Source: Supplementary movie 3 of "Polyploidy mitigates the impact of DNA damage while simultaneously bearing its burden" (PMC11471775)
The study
The authors compare diploid and polyploid cells, mainly the human liver cancer line Huh7, and ask how ploidy affects DNA damage, cell cycle progression and senescence. Stable polyploid lines arose spontaneously while stable Huh7 lines were being made.

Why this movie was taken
It belongs to the time-lapse comparison of diploid and polyploid cells, cited for cells without drug treatment. It follows a binuclear polyploid Huh7-Fucci cell; the companion movies show a diploid cell and a mononuclear polyploid cell. Single panel, fluorescence only. The Fucci reporters show cell cycle stage: AzaleaB5 (red) alone marks G1, h2-3 (green) alone marks S, and both together (yellowish) mark G2/M. Filled and open white arrowheads are drawn on the first frame; their meaning is not stated. The methods give one image every 15 min for 114 h in total; the span of this clip is not stated. No clock or scale bar is visible in the two frames supplied.

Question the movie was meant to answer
How does a polyploid cell with two nuclei pass through the cell cycle and divide, and what daughters does it form?

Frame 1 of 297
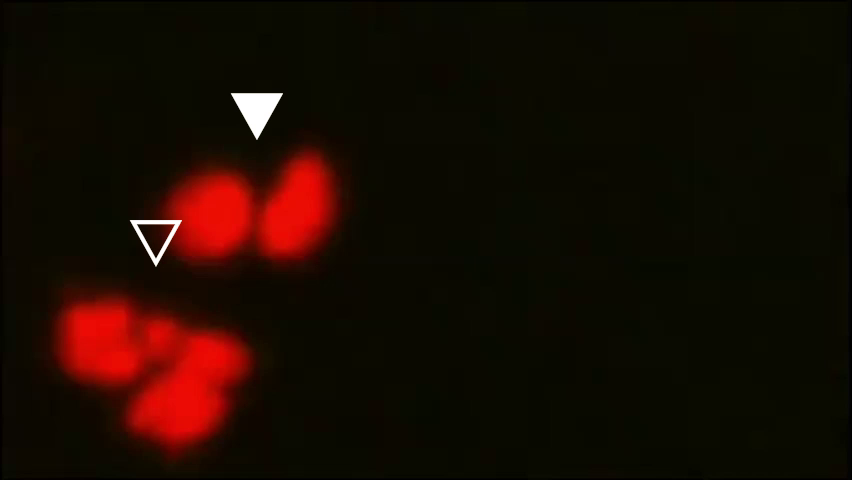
Every nucleus here carries AzaleaB5 without detectable h2-3, so these Huh7 cells are in G1. In Fucci sensors of this type, AzaleaB5 is normally fused to a Cdt1 fragment that CUL4-Ddb1 destroys once DNA replication begins, and h2-3 to a geminin fragment that APC/C-Cdh1 destroys from late mitosis through G1. AzaleaB5 should therefore vanish at S-phase entry as h2-3 builds up, then return in G2, and h2-3 should be lost as the cell leaves mitosis.

The paired nuclei beneath the filled arrowhead, similar in size and signal, probably belong to one binuclear cell. The group beneath the open arrowhead has lobed nuclei and a much smaller body between them, perhaps a nuclear fragment or micronucleus, which would hint at an earlier faulty division. Only nuclei fluoresce, so the cell borders are invisible and neither grouping can be confirmed; the pair could also be two neighbouring cells.

Two nuclei in one cytoplasm share cyclins, CDKs and ubiquitin ligases, so they should enter S phase and mitosis together. In other binucleate cells the chromosomes can then merge on one spindle, giving two mononuclear daughters, or segregate on a multipolar spindle, or cytokinesis can fail. The movie tests which route this cell takes without drug.

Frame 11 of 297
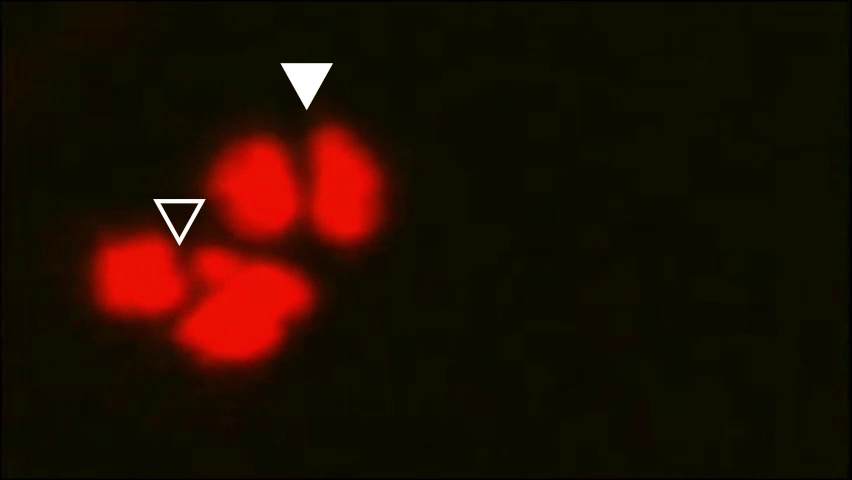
All the cells remain in G1: AzaleaB5 persists in every nucleus with no detectable h2-3, so neither group has begun the CUL4-Ddb1-driven loss of AzaleaB5 that marks S-phase entry. The signal looks close to saturation, so a modest rise in AzaleaB5 would be missed.

The paired nuclei turn and reshape but keep the same narrow gap as they travel, as expected if one cytoplasm and cytoskeleton hold them together. This supports a single binuclear cell, although two tightly attached neighbours could move the same way. The lower group also travels, and it closes in on the pair, so stage drift alone cannot explain the movement; the cells are probably crawling or being pulled together by contacts. Its small body stays beside the lobed nucleus, consistent with a micronucleus or nuclear lobe rather than loose debris.

The arrowheads follow the two groups, so they appear to be tracking labels for two cells or cell groups.

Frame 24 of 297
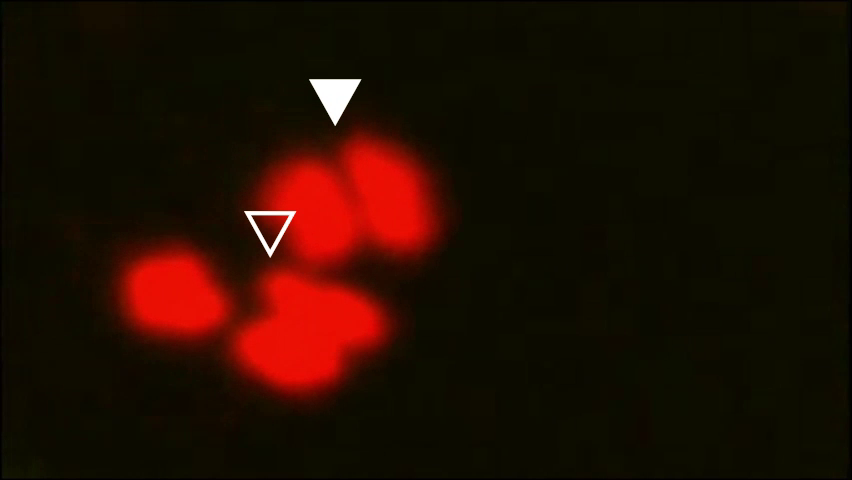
All the nuclei stay in G1: AzaleaB5 persists and no h2-3 appears, so neither marked cell shows any sign of entering S phase. What changes is the arrangement of the nuclei. The pair under the filled arrowhead draws together until its gap is only a thin cleft. Both nuclei tilt the same way as they travel, as expected if shared microtubules and motors position them in one cytoplasm, although tightly packed neighbours could look similar.

In the lower group, the solitary nucleus moves only about half as far as the lobed mass, which travels with the pair. It could belong to a separate cell, but nuclei can also shift apart inside one large cell, so this movement does not settle it. The small body becomes continuous with the upper part of the mass, and a notch now separates this part from the lower one. I would therefore revise the micronucleus reading: the small body is more likely a lobe, and the mass is either two overlapping nuclei or one deeply lobed nucleus, because the saturated signal hides any boundary inside it.

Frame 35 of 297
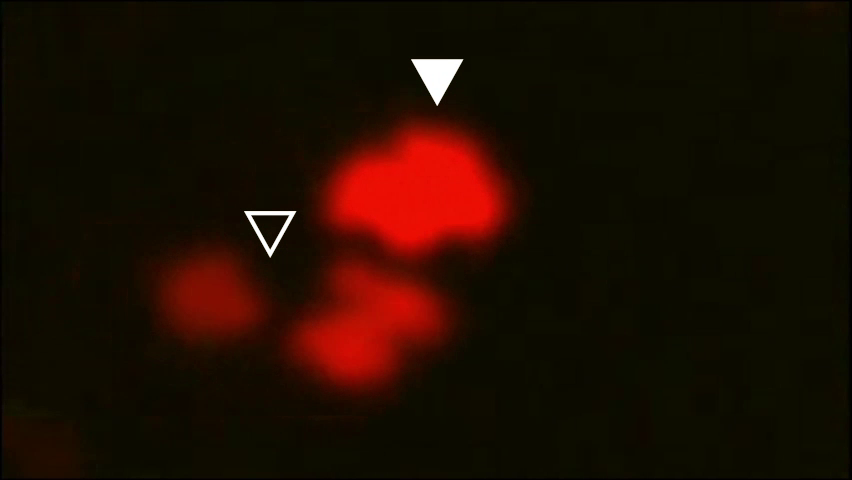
The solitary nucleus and the lobed group are probably entering S phase, while the pair under the filled arrowhead appears to stay in G1. AzaleaB5 falls abruptly after a long plateau, first and furthest in the solitary nucleus, then in the group, as expected if CUL4-Ddb1 starts destroying the reporter once replication begins. The pair stays bright in the same frames, so focus loss cannot be the main cause. h2-3 is not yet detectable, so S phase awaits that signal. Saturation may hide when the decline began, or an early decline in the pair.

Both main parts of the lobed group dim together, as one nucleus or two nuclei in one cytoplasm would do, and the lower signal now reveals two joined bodies. The solitary nucleus follows almost the same course, at most slightly ahead, so it may share that cytoplasm or belong to a neighbour at the same stage.

The pair's cleft disappears as its nuclei press together or overlap; with saturated signal, this is not evidence of nuclear fusion. The open arrowhead lies between the solitary nucleus and the lobed group, so it may mark both.

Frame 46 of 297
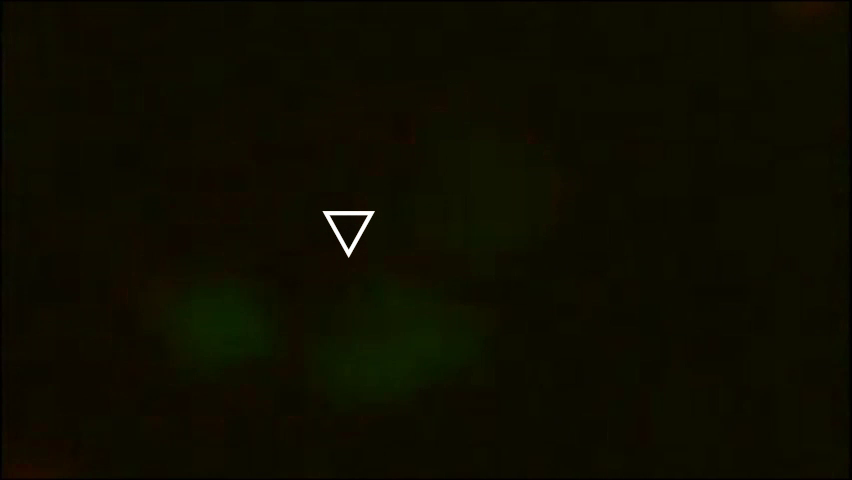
The central cells have now left G1, in two waves, while faint AzaleaB5 persists in cells at the field edges. AzaleaB5 vanishes first from the solitary nucleus and lower group, within about 45 minutes of its first clear fall, and faint h2-3 then builds there, supporting S-phase entry over focus loss. The pair follows about an hour later, going from saturated to no detectable AzaleaB5, with at most a trace of h2-3 so far.

Such steep loss points to active destruction rather than dilution. CUL4-Ddb1 is known to recognise Cdt1 on replication-engaged PCNA, so the drop probably reports origin firing. h2-3 lags because it must be newly made once APC/C-Cdh1 is switched off.

The pair's nuclei fade almost together and remain distinguishable as a brighter and a dimmer body. That fits shared S-phase signals in one cytoplasm and argues against fusion; unequal AzaleaB5 content or overlap could explain the brightness difference.

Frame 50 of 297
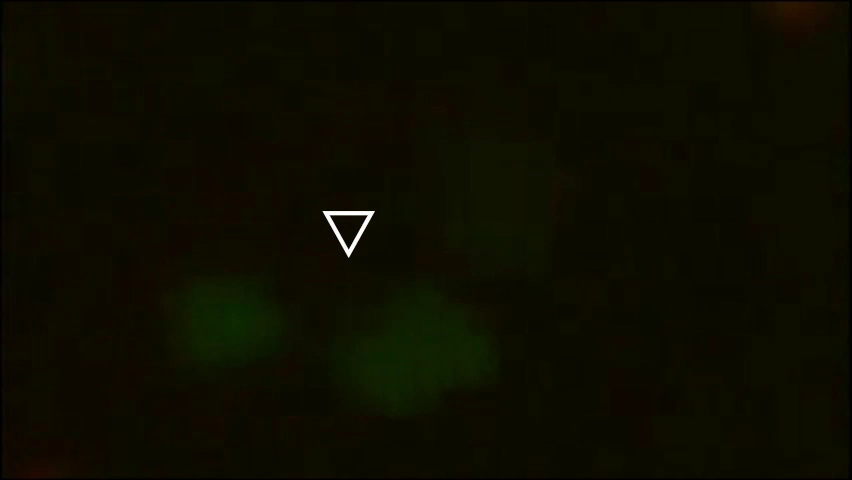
The central cells stay in early S phase, with no AzaleaB5 returning and h2-3 still weak. h2-3 is at most slightly stronger in the solitary nucleus and lower group, and the crisper outlines may be a compression effect. The interval is only about 45 minutes, at 15 minutes per distinct image. A slow rise is expected, because the geminin-based reporter must be newly made after APC/C-Cdh1 is switched off, whereas AzaleaB5 can be destroyed quickly.

The pair still lags: brightening shows only a trace there, too weak to separate early h2-3 from residual AzaleaB5, and its two nuclei can no longer be told apart. That fits its later S-phase entry. In the lower group, h2-3 is similar across the whole lobed mass, as one nucleus or a shared cytoplasm would predict. Faint AzaleaB5 still marks cells at the field edges.

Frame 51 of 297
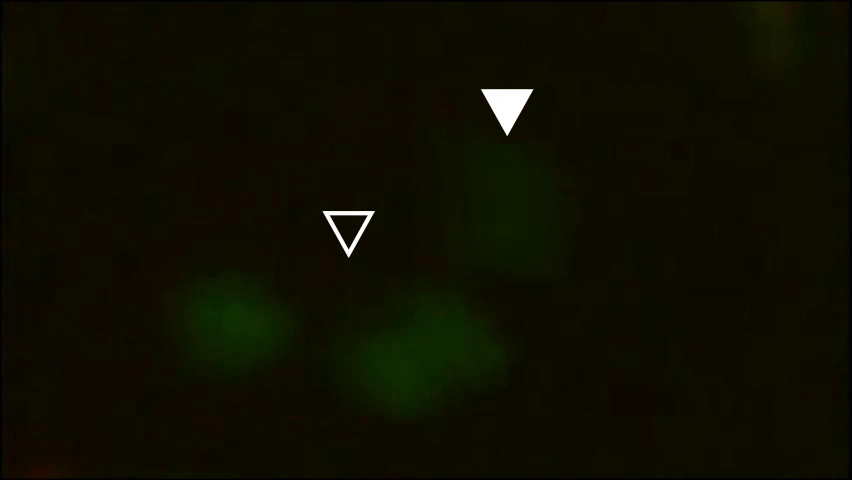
The central cells remain in early S phase, and one frame, about 15 minutes if each is a single acquisition, brings no clear cell cycle step. h2-3 is still strongest in the solitary nucleus and the lower group, with no AzaleaB5 returning, so neither shows a sign of reaching G2. Such a short interval should add little reporter, since h2-3 builds up only as new protein is made and spared from APC/C-Cdh1.

The filled arrowhead is drawn again above the faint pair, so the label still points to this late-entering cell. The pair's weak signal now looks more like h2-3 than residual AzaleaB5, which would fit S phase beginning there, but the difference is within compression flicker and needs later frames to confirm. Its two nuclei cannot be separated, so whether they accumulate h2-3 together is still open.

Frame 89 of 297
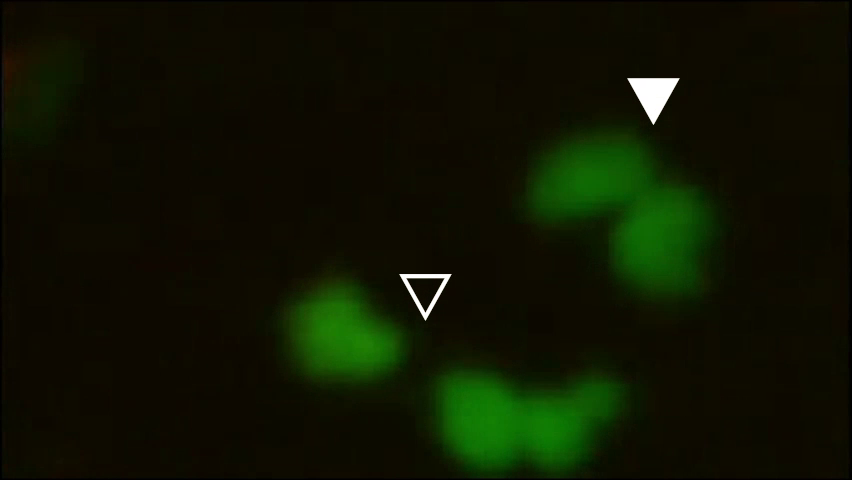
The central cells are advancing through S phase: h2-3 climbs steadily in every nucleus over about 6 hours (15 min per distinct image), as expected for newly made reporter accumulating while APC/C-Cdh1 is off. By the end the solitary nucleus also carries a little AzaleaB5, roughly a seventh of its h2-3 signal, while every other central nucleus stays near a fiftieth at similar h2-3. Bleed-through should affect them all equally, so this nucleus is probably finishing replication and nearing G2 first.

The pair's trace signal proves to be h2-3, confirming its later S-phase entry. Its nuclei separate into two bodies that brighten almost in step while staying side by side. This rules out the fusion its overlap might have suggested and supports shared S-phase control in one cytoplasm, although synchronous sister cells could look alike.

The lower group spreads into joined lobes with a small projection that also carries h2-3, probably an irregular nuclear lobe. The open arrowhead lies between this group and the solitary nucleus, and both gain h2-3 together, as one shared cytoplasm would predict without proving it.

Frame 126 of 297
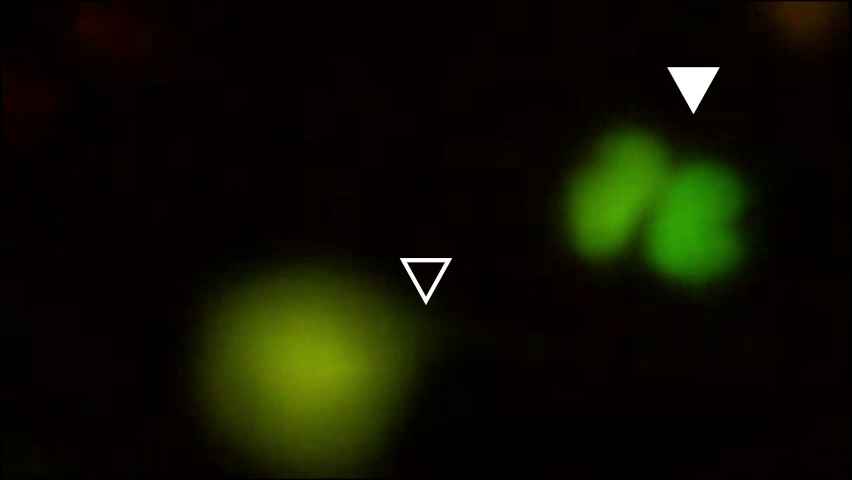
The cell under the open arrowhead completes S phase, passes through G2 and enters mitosis. AzaleaB5 climbs beside h2-3 in the solitary nucleus and starts to return about 2 h later in the lobed group. Then, between one image and the next at frames 119–120, both nuclear signals give way to one faint, diffuse cloud, and by frame 126 a single large round body carries both reporters. Nuclear envelope breakdown probably released the reporters into the cytoplasm, and rounding then concentrated them; lifting out of focus would add blur.

A single cloud and a single round body argue strongly that the solitary nucleus and lobed group shared one cytoplasm. Their staggered AzaleaB5 return is compatible with that: CUL4-Ddb1 acts at replicating DNA, so each nucleus can stabilise the reporter when its own replication ends, yet both enter mitosis within 15 minutes of each other.

The pair stays in interphase but is also moving from S phase into G2: h2-3 is still rising and AzaleaB5 returns in one nucleus first, then in the other. Spindle arrangement remains invisible, and no division is seen yet.

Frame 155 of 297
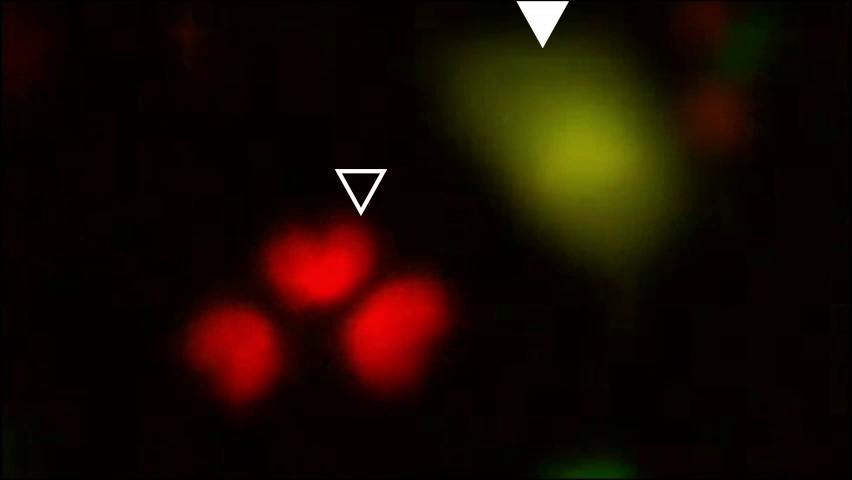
The cell under the open arrowhead leaves mitosis with three nuclei of broadly similar size, which points to chromosome segregation on a multipolar, probably tripolar, spindle. Its rounded body brightens while AzaleaB5 gains on h2-3; h2-3 then disappears over about two images, by frame 138, and three AzaleaB5-only masses stand apart one image later. That abrupt loss fits APC/C-driven destruction at mitotic exit. Mitosis lasted about 3 h from envelope breakdown, at 15 min per distinct image, perhaps because the spindle checkpoint waited on many chromosomes and extra poles; extra centrosomes are a guess.

For a few images AzaleaB5 left in the cytoplasm outlines the dividing cell. It forms three lobes, one around each mass, with indentations between them, so cleavage furrows probably started along three planes. The haze then clears as the nuclei enlarge and import the reporter, which hides whether the furrows were completed: three daughters, a binucleate daughter plus another, or one trinucleate cell all remain possible.

The pair passes through G2, with AzaleaB5 ahead in one nucleus throughout. At frame 153 both nuclei give way together to one diffuse cloud, which strongly supports one binuclear cell entering mitosis.

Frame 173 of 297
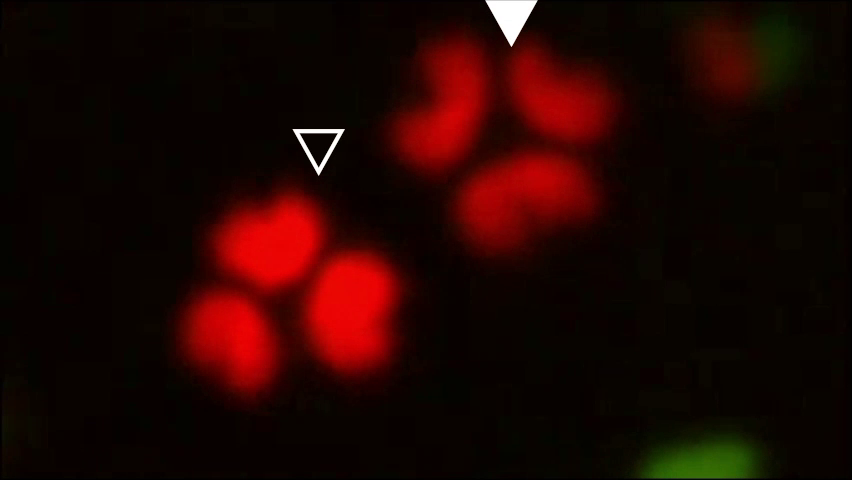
The pair's cell completes mitosis and, like its neighbour, forms three G1 nuclei. From one image to the next, about 15 minutes, h2-3 vanishes while AzaleaB5 remains and gathers into three bodies, as expected when APC/C destroys the geminin-based reporter at mitotic exit. This mitosis takes only about 45 minutes from envelope breakdown, against about 3 h next door, so splitting three ways does not by itself require a long mitosis.

Three broadly similar masses from two nuclei point to both chromosome sets mixing on one tripolar spindle. The new nuclei curve with their notches facing outward, where three poles would lie, because chromosome masses often cup around a pole in anaphase. Two bipolar spindles whose neighbouring sets merged could also yield three, but one nucleus should then be larger.

The leftover AzaleaB5 haze lies on the outer, pole side of each nucleus and fades sooner from the centre, so furrows probably cut in between the masses; it clears before completion can be judged. The earlier trio stays in G1. Both trios remain clustered, so daughter number stays open; unequal chromosome sharing is likely but not measured.

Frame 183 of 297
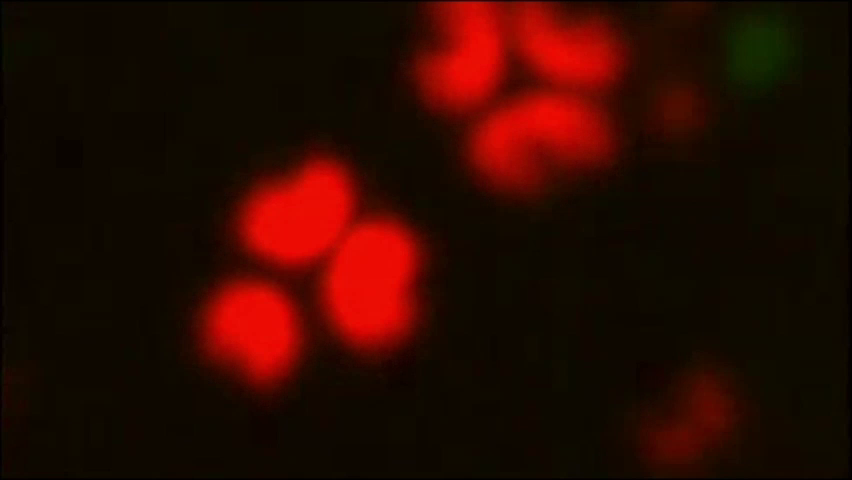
Both trios remain in early G1, about 1.75 h further on at 15 min per distinct image. AzaleaB5 persists without h2-3, as expected while APC/C-Cdh1 stays active and replication has not begun. The filled-arrowhead trio brightens by about a tenth in all its nuclei, then takes a larger last step that the background partly shares, so AzaleaB5 is probably accumulating in the new G1 nuclei.

The daughter nuclei neither scatter nor fuse. In the open-arrowhead trio, two draw closer while the third stays slightly apart and becomes rounder; the other trio keeps its deep notches. Continued clustering fits a shared cytoplasm after failed or partial cytokinesis, but freshly divided daughters that stay attached would look similar.

An h2-3-bright neighbour at the field edge becomes rounder and more diffuse, then loses h2-3 within about 30 minutes, leaving faint AzaleaB5 that resolves into two adjoining bodies. It probably exits mitosis with two chromosome masses, a useful contrast with the three-way divisions, although blur leaves a single bilobed nucleus possible.

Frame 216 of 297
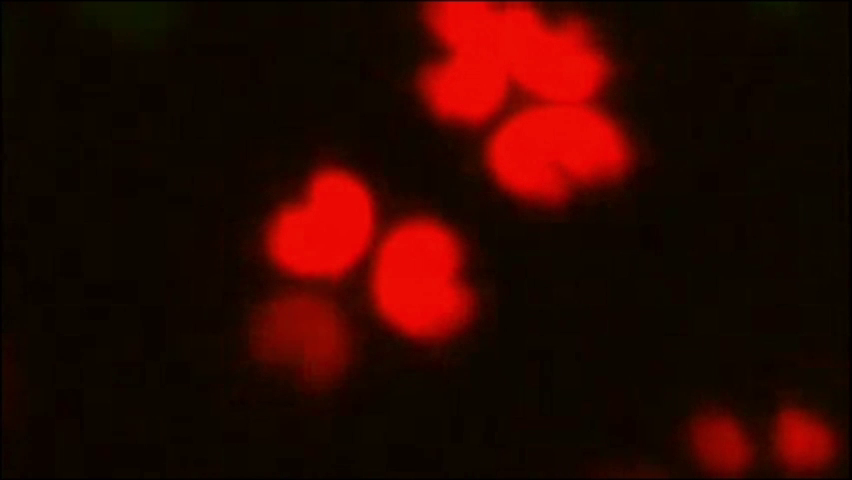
One nucleus of the open-arrowhead trio probably enters S phase: its AzaleaB5 drops from saturation to little over half of that between frames 215 and 216, about 15 minutes, while the other two stay saturated. This resembles the parent cell's G1 exit and fits CUL4-Ddb1-driven destruction as origins fire, roughly 13 h after mitotic exit at 15 min per distinct image. Saturation may hide a slightly earlier start. h2-3 is not yet detectable, so confirmation awaits it; defocus alone would hardly dim one nucleus so strongly.

Such asynchrony could mean that this nucleus occupies its own daughter cell, but it does not show it, because the reporter is destroyed at each nucleus's replicating DNA, and the parent's nuclei also lost AzaleaB5 at slightly different times.

The filled-arrowhead trio stays in G1 without h2-3, and its AzaleaB5 rises steadily towards saturation. Its deep notches persist. A small, dim AzaleaB5 body, about a third the size of these nuclei, passes along the trio's flank and is probably a separate cell or fragment.

The edge neighbour's two bodies separate, favouring two nuclei over a bilobed one, although other nuclei crossing the edge make their identity uncertain.

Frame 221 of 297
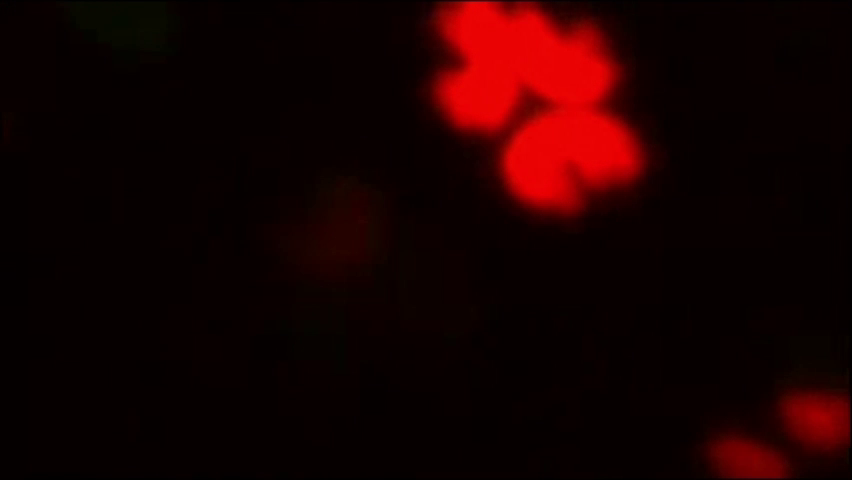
All three nuclei of the open-arrowhead trio now lose AzaleaB5, so together they are probably entering S phase. The loss runs in sequence: the nucleus that was already dim fades first, then its neighbour, then the notched one, which keeps only a trace at the end. The three fall to about half their plateau within roughly 45 minutes of one another, at 15 min per distinct image, each taking two or three images. The other trio stays bright, which argues against an illumination or field-wide focus change and favours CUL4-Ddb1-driven destruction. h2-3 is not yet clearly detectable, as in the parent's lag.

Such close timing fits one shared cytoplasm with slightly staggered origin firing, although sister cells can also enter S phase nearly together. Saturation may exaggerate the stagger.

The filled-arrowhead trio remains in G1, as its later mitotic exit would predict.

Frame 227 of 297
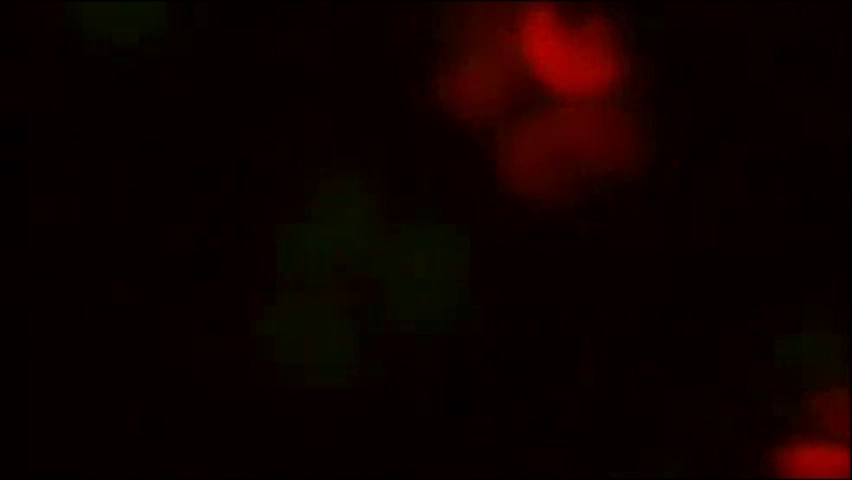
The filled-arrowhead trio is now probably entering S phase. AzaleaB5 starts to fall in two nuclei between frames 224 and 225 and drops to about a third of its plateau or less in them by frame 227, while the third nucleus lags but is dimming too. An edge neighbour stays bright, so field-wide defocus is unlikely and replication-coupled CUL4-Ddb1 destruction fits better. Both trios thus show staggered loss, which each nucleus's own origin firing could produce within one cytoplasm, although separate sister cells remain possible.

The open-arrowhead trio gains faint h2-3 in all three nuclei without AzaleaB5, supporting its S-phase entry. The similar levels suggest that APC/C-Cdh1 has been switched off in all three together, but compression probably hides the true onset.

The filled-arrowhead trio left mitosis about 3.25 h after the other, yet loses AzaleaB5 only about 1.5 h later at 15 min per distinct image, so its G1 was shorter, roughly 11.5 h against 13 h. Having three nuclei has therefore not imposed a lasting G1 arrest on either trio.

